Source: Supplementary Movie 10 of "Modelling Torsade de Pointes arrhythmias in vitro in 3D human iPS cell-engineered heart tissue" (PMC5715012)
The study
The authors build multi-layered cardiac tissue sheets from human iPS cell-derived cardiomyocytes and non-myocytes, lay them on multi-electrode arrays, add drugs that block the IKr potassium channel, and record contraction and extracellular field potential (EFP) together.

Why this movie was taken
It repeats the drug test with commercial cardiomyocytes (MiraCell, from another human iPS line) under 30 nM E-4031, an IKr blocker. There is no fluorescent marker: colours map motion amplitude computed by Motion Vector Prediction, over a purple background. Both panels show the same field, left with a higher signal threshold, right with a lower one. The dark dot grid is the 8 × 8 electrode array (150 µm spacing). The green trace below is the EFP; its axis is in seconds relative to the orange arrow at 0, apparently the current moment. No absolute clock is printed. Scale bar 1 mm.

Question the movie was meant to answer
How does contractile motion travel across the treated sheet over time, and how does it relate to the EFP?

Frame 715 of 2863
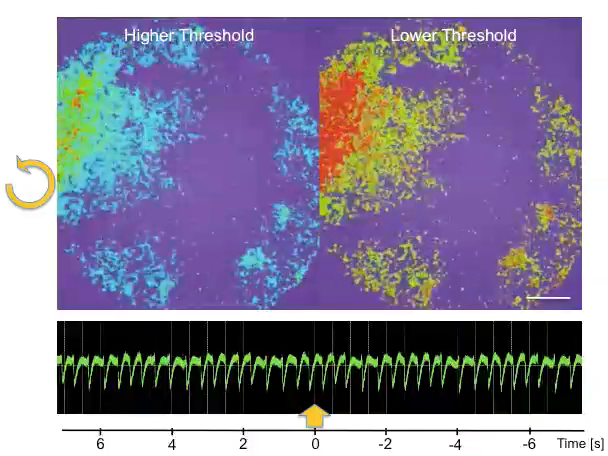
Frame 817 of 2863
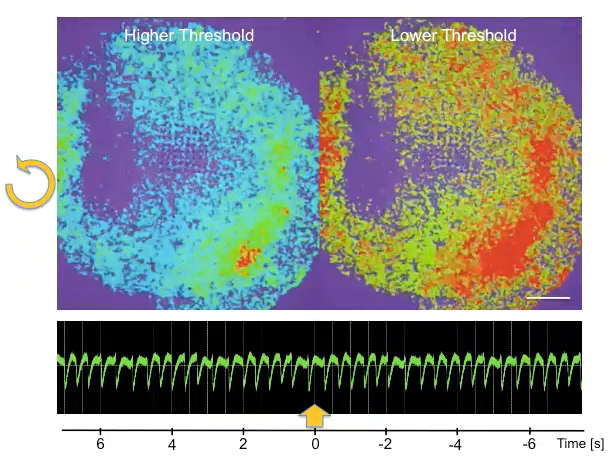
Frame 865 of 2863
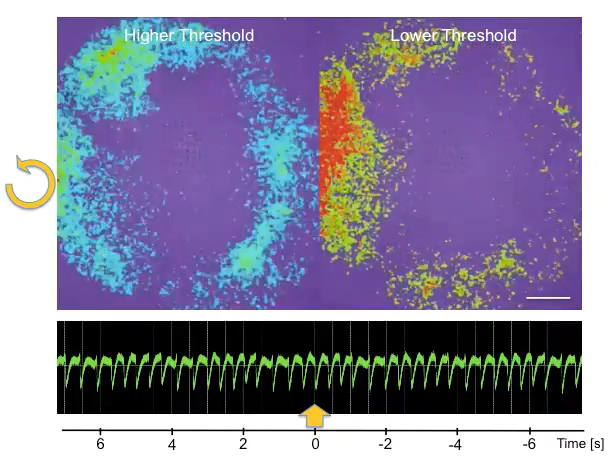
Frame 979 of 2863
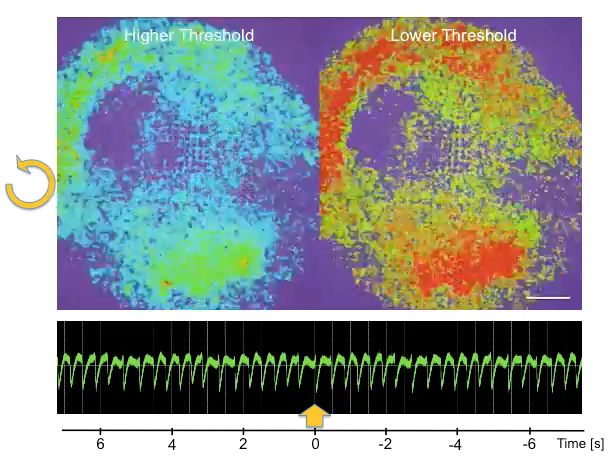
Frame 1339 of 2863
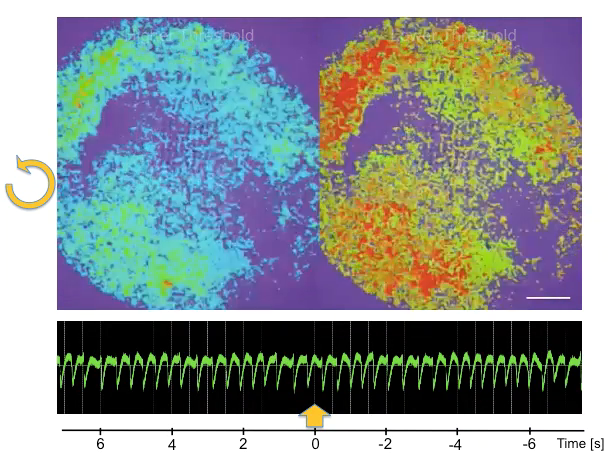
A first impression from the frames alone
Motion often occupies two opposite sectors at once, as one rotating arm would look when contraction and relaxation both register. Seen: the map often has two lobes facing each other across a quieter centre. Entry side and far side move together at 491, 655, 2617 and 2699. Upper and lower rims move together at 900 and 2863. Upper entry corner and far lower corner move together at 409 and 1391. Established: unsigned motion amplitude registers both shortening and lengthening. Inference: a single rotating wave would then show a contracting lobe and a relaxing lobe about half a turn apart, and the pattern would look alike twice per EFP cycle. This could explain why the map does not repeat cleanly at the EFP rate. It also affects direction. At intervals near 0.35 s the pattern half-period is about 0.175 s, so comparing maps every 0.08 s is almost half a pattern cycle, and apparent direction becomes unreliable. The lost counterclockwise bias at the faster, later rates could therefore be aliasing rather than a change in the wave. Two drivers, or an elastic stretch mode of a sheet driven by one focus, could also give paired lobes.

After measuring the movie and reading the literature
Facing motion patches are no commoner than chance
In a drug-treated sheet of human heart cells, the motion map sometimes shows two facing patches, but such frames are no commoner than chance, and the fact that both contraction and relaxation light up the map is already stated in the paper.

The reader saw motion in two facing sectors and proposed that one rotating arm lights up twice, once when the muscle shortens and once when it relaxes. The deciding tests, signed motion and full-rate rim motion, cannot be run on this file: it holds unsigned colour maps, and only every fifth frame could be read.

The principle is sound, and the authors state it. Their system reports speed as a positive number and records contraction and relaxation as two waves. Supplementary Fig. 7 plots the two peaks, and Movie 11 labels a wavefront and a wavetail. Untreated tissue in Movie 3 gives two motion pulses in 4 of 4 complete beats. In Movie 4, an anchored spiral decoded at every frame, local motion has power at 2.84 Hz, the beat rate, and at 5.7-5.8 Hz, twice it.

The pattern claimed for Movie 10 is weaker. Six of the eight listed frames have a two-lobe term larger than the one-lobe term, one barely. Over 516 tachycardia frames the two-lobe term wins in 36%, against 39.5% (34-47%) when parts of the rim are shifted in time, and opposite sectors do not correlate. None of three other re-entry movies shows an excess. A simulated arm with bands half a turn apart gives 99%, so exact facing pairs are not the rule. Pairs at other spacings remain possible.

Before about 28 s something slower organises the map. A sector of strong motion turns clockwise about every 2.7 s, and the map repeats after about seven EFP beats. The strongest two-lobe signal there is the second harmonic of that sector. This explains why the map fails to follow single EFP beats early better than doubling does. I infer that it is the moving spiral core, which the authors report, but I did not track the core. Later the slow term has no single direction, and at 39-47.6 s the map shows borderline locking to single beats, so the account covers only the early part.

The sampling warning is fair: two waves per beat at 0.35 s is 5.7 Hz, just under the 6 Hz limit of the decoded frames. Whether aliasing caused the late loss of direction is untested.

Overall, contraction plus relaxation probably contributes (about 75%), but facing pairs are no commoner than chance. The nearest outside paper opened, PMC7511828, measures the same two waves in sheets without re-entry. Little is left as new.

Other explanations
(a) Half-turn contraction/relaxation pair from one arm as the rule: predicts most frames two-lobed; 36% found and zero opposite correlation. About 10%.
(b) Coincidence of patchy rim motion with fixed bright areas at the left edge and lower right: fits the surrogate match and the mean map. About 60% as a contributor; not exclusive of contraction plus relaxation.
(c) Elastic stretch mode of a sheet driven by one focus: a standing mode gives equal power both ways; the early two-lobe spectrum is one-sided. About 10% as main cause. The late spectrum is not clearly one-sided, so it is less well excluded there.
(d) Two drivers: not tested directly; no clear lab-frame two-lobe term at the EFP rate. About 5%.
(e) Display or decoding artefact: both panels agree, maps change at every kept step outside the pause, and EFP and motion pauses coincide. Unlikely as the source of motion; threshold colouring does sharpen lobes.

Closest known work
PMC5715012 (source, opened): states that unsigned speed registers contraction and relaxation and labels wavefront and wavetail. Left over: only the count of paired lobes and the sampling remark.
PMC7511828 (opened; nearest outside paper): Sony motion vectors with field potentials in human iPS cardiomyocyte sheets, contraction and relaxation waves measured separately. Differs: paced or spontaneous beats, no re-entry.
PMC6224482 (abstract in search only): marker-free tracking for deformation in contracting hearts.
Five searches gave no paper on paired lobes in unsigned motion maps of re-entry; that is a limited search.

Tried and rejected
Signed motion or divergence: impossible from colour-coded unsigned maps. Frames between the kept ones: not available. EFP jitter to undo aliasing: only partly separates terms, and the two clocks disagree on the fast ones. An early 90 frames per s estimate came from misread plot coordinates and was corrected. Movies 6 and 7 are kept at every 6th frame, so their two-per-beat band is at or beyond the limit. Movie 4 covers only part of the sheet, and its two-lobe term is larger at the beat rate (13.7%) than at twice it (6.5%). The first Movie 4 script failed and was rerun. The time-shift surrogate is weak for strictly periodic data, as its wide range on the simulation shows. Movie 7's slow term runs counterclockwise (-0.38 Hz), so slow clockwise drift is not general.

